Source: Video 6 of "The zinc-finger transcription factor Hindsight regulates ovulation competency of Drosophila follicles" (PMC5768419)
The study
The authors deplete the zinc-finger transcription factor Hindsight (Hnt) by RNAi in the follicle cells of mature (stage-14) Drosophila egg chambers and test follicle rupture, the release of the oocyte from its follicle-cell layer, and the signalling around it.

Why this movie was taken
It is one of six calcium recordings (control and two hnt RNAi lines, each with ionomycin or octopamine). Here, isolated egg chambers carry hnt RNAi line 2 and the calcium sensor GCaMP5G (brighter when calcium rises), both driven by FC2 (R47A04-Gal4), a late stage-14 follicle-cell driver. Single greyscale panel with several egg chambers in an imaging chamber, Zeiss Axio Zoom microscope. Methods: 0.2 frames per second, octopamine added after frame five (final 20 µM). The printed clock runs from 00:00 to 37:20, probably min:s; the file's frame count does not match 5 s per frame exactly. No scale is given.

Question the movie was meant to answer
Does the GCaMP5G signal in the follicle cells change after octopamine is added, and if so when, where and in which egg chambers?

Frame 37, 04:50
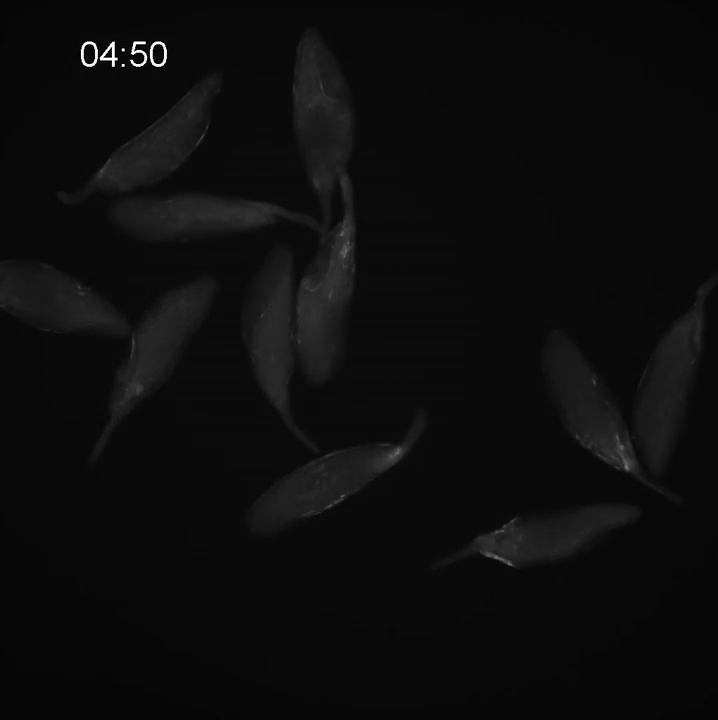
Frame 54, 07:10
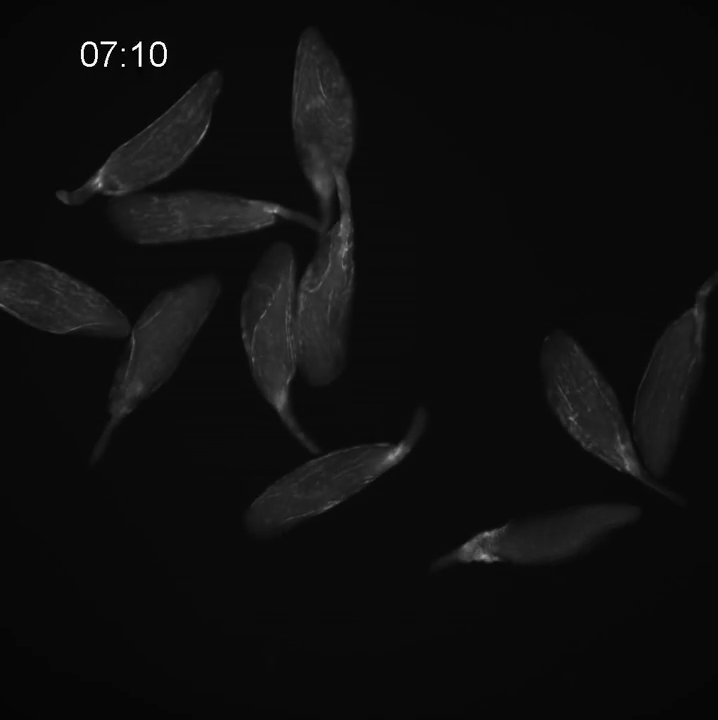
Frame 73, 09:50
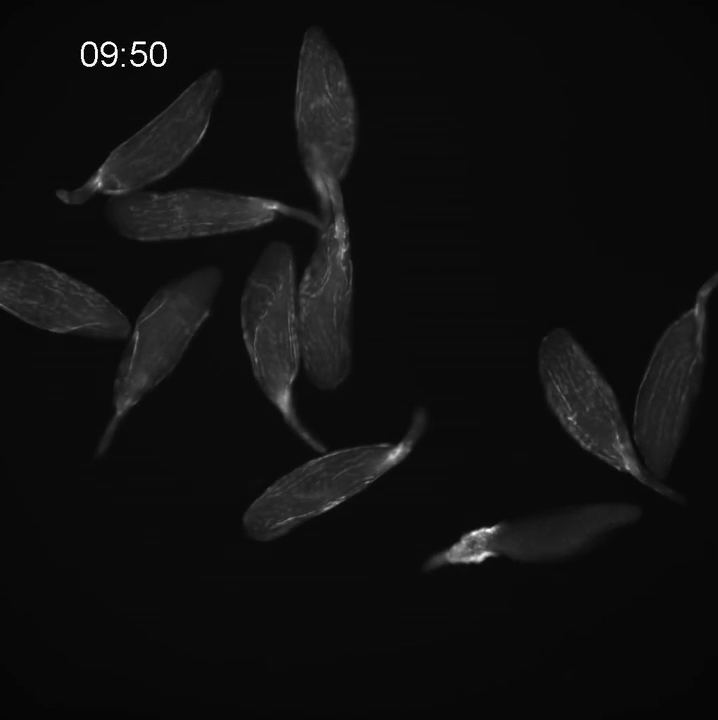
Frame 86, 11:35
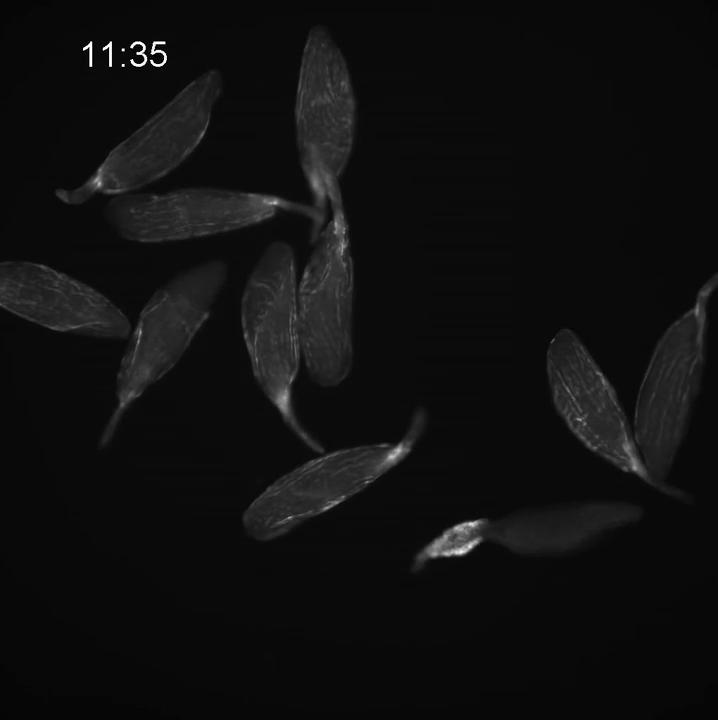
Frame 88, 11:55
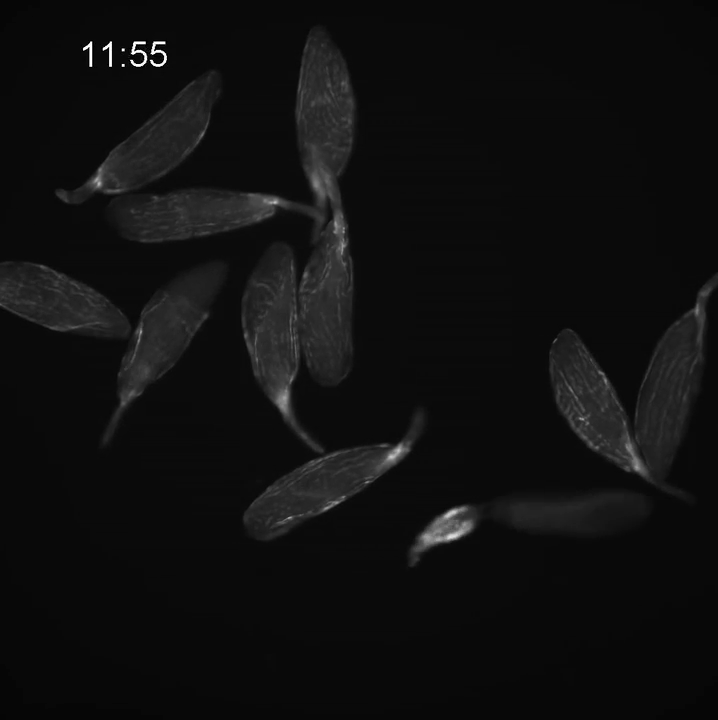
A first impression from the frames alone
The detached cap gains total GCaMP5G signal as the attached layers brighten. Seen: the cap becomes by far the brightest tissue between about 05:45 and 09:50, then levels off when the attached layers reach their plateau. The earlier notes record a several-fold gain in summed signal. Crowding concentrates light but should not add much. Inference: cells of an already detached layer may share the octopamine response, or respond more strongly because tearing, shortening or better hormone access raises their calcium. Tissue emerging from behind the opaque egg is the main competing source of light.

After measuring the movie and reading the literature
Peeled-back follicle layer still brightens with its neighbours
In one fly egg chamber, a cell layer that had already pulled back to the front of its egg gained extra calcium-sensor light during the same few minutes as the layers still wrapped around neighbouring eggs, more than crowding of the cells is likely to add, but no calcium-blind dye was used to prove it.

First, what is missing: there is no calcium-blind dye, z-stack or drug-free movie, and only one chamber retracted before the general rise. Calcium and octopamine as causes are therefore inferred.

When a fly follicle ruptures, its cell layer is squeezed to the front of the egg. Crowding alone makes such caps bright: RFP caps, blind to calcium, look compact and bright too. The question is whether this cap gains light.

It does. Chamber A's sum is flat while its rim pulls back (148.7k at frame 28, 147.0k at frame 43). The rim then stays put while the sum rises from 146k to 266k by frames 75-79. The bare part of the same egg does not brighten and almost nothing saturates.

How much could crowding and exposure add? A second chamber answers, once. It retracts at frames 158-200, after the general rise. Its sum gains 6%, and its light above egg level rises 1.48-fold. Chamber A's rose about 4.5-fold. That second chamber, while still covering its egg, rose 2.7-fold in the general rise; 2.7 times 1.48 is about 4, so ordinary response plus geometry nearly accounts for the cap (the multiplication is inference).

Several results cut against a simple reading. The cap's half-rise is the latest of six regions, frame 62 against 44-57. Step-by-step changes correlate weakly. A flat sum during retraction could hide a fall offset by exposure, because a neighbour dimmed then. Edges fill in during the rise. A rupture in control video 4 gave a short-lived rise. The claim of a stronger response is unresolved: chamber A has the highest fold on two of three baselines by small margins, and lies below the intact neighbour on the third.

No other movie repeats it clearly (0 of 5). Video 3 has a suggestive case under ionomycin; video 1 is clipped.

The source paper reports no octopamine rise in this genotype, from central regions against the first five frames. Here five of five other regions measured, including two pairs, end 1.26- to 1.46-fold above frames 1-5, but these are whole-chamber sums, not the paper's regions, so the difference is not a refutation. The cap itself is not mentioned in what was read. The nearest paper gives the same delay in mature follicles. What remains new is one retracted layer joining that window: a small extension.

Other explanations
Crowding alone (0.05): compact RFP caps are bright in Figs 4 and 6, so peak brightness is no evidence; but B2 gained only x1.48 above egg level on crowding.
Exposure of far-side tissue, thickening or focus as the main cause (0.20): edges fill in at frames 50-66 and the late half-rise fits; the small change on sliding off (3%) and B2 speak against.
Retraction- or tear-linked calcium, or enhanced response (0.10): not excluded. A has the largest fold on two of three baselines, by small margins over C (1.50 v 1.45; 1.86 v 1.66), but is below C from frames 43-46 and in absolute gain on the early baseline (89k v 95k); from 25-28 they are equal (123k each). Neither 'stronger' nor 'no stronger' is proven.
Lamp, gain or saturation (under 0.02): egg steady or falling.
Untestable: video 1 rupture, over 1,000 clipped pixels.

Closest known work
Nearest: PMC4608792 (opened, passages). Same lab, driver and sensor; calcium signal rises about six minutes after octopamine in mature follicles, maximum near 6:30. Left as new: the same window in a layer already retracted, in hnt RNAi tissue, in one chamber.
PMC5768419 (source, opened, passages and figures): same movie, main-body region, reports no rise.
PMC4335033 (opened, passages): residual follicle cells are squeezed to the anterior and form a corpus luteum; no calcium result in passages returned.
PMC8285897 (opened, passages): pooled GCaMP6f octopamine traces by plate reader; cannot resolve caps.
PMC6065002 (opened, passages): pathway summary only.
Five searches gave no paper on calcium in the retracted layer.

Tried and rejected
Fixed boxes with integer background gave false 15-28% jumps and false step correlations near 0.9. The earlier B2 gain of 95k included part of the touching left-edge chamber; split by a fixed line it is 73k. My first statement that the gain was 'no stronger' than neighbours did not survive a change of baseline and is withdrawn. Threshold-based cap sums inflate fold change. Video 1 is saturated; the left-edge chamber of video 4 has its layer out of view. Video 3: anterior box 48k to 93k, neighbours 319k to 744k, kept only as a hint since stripping time is unknown and glare is possible.

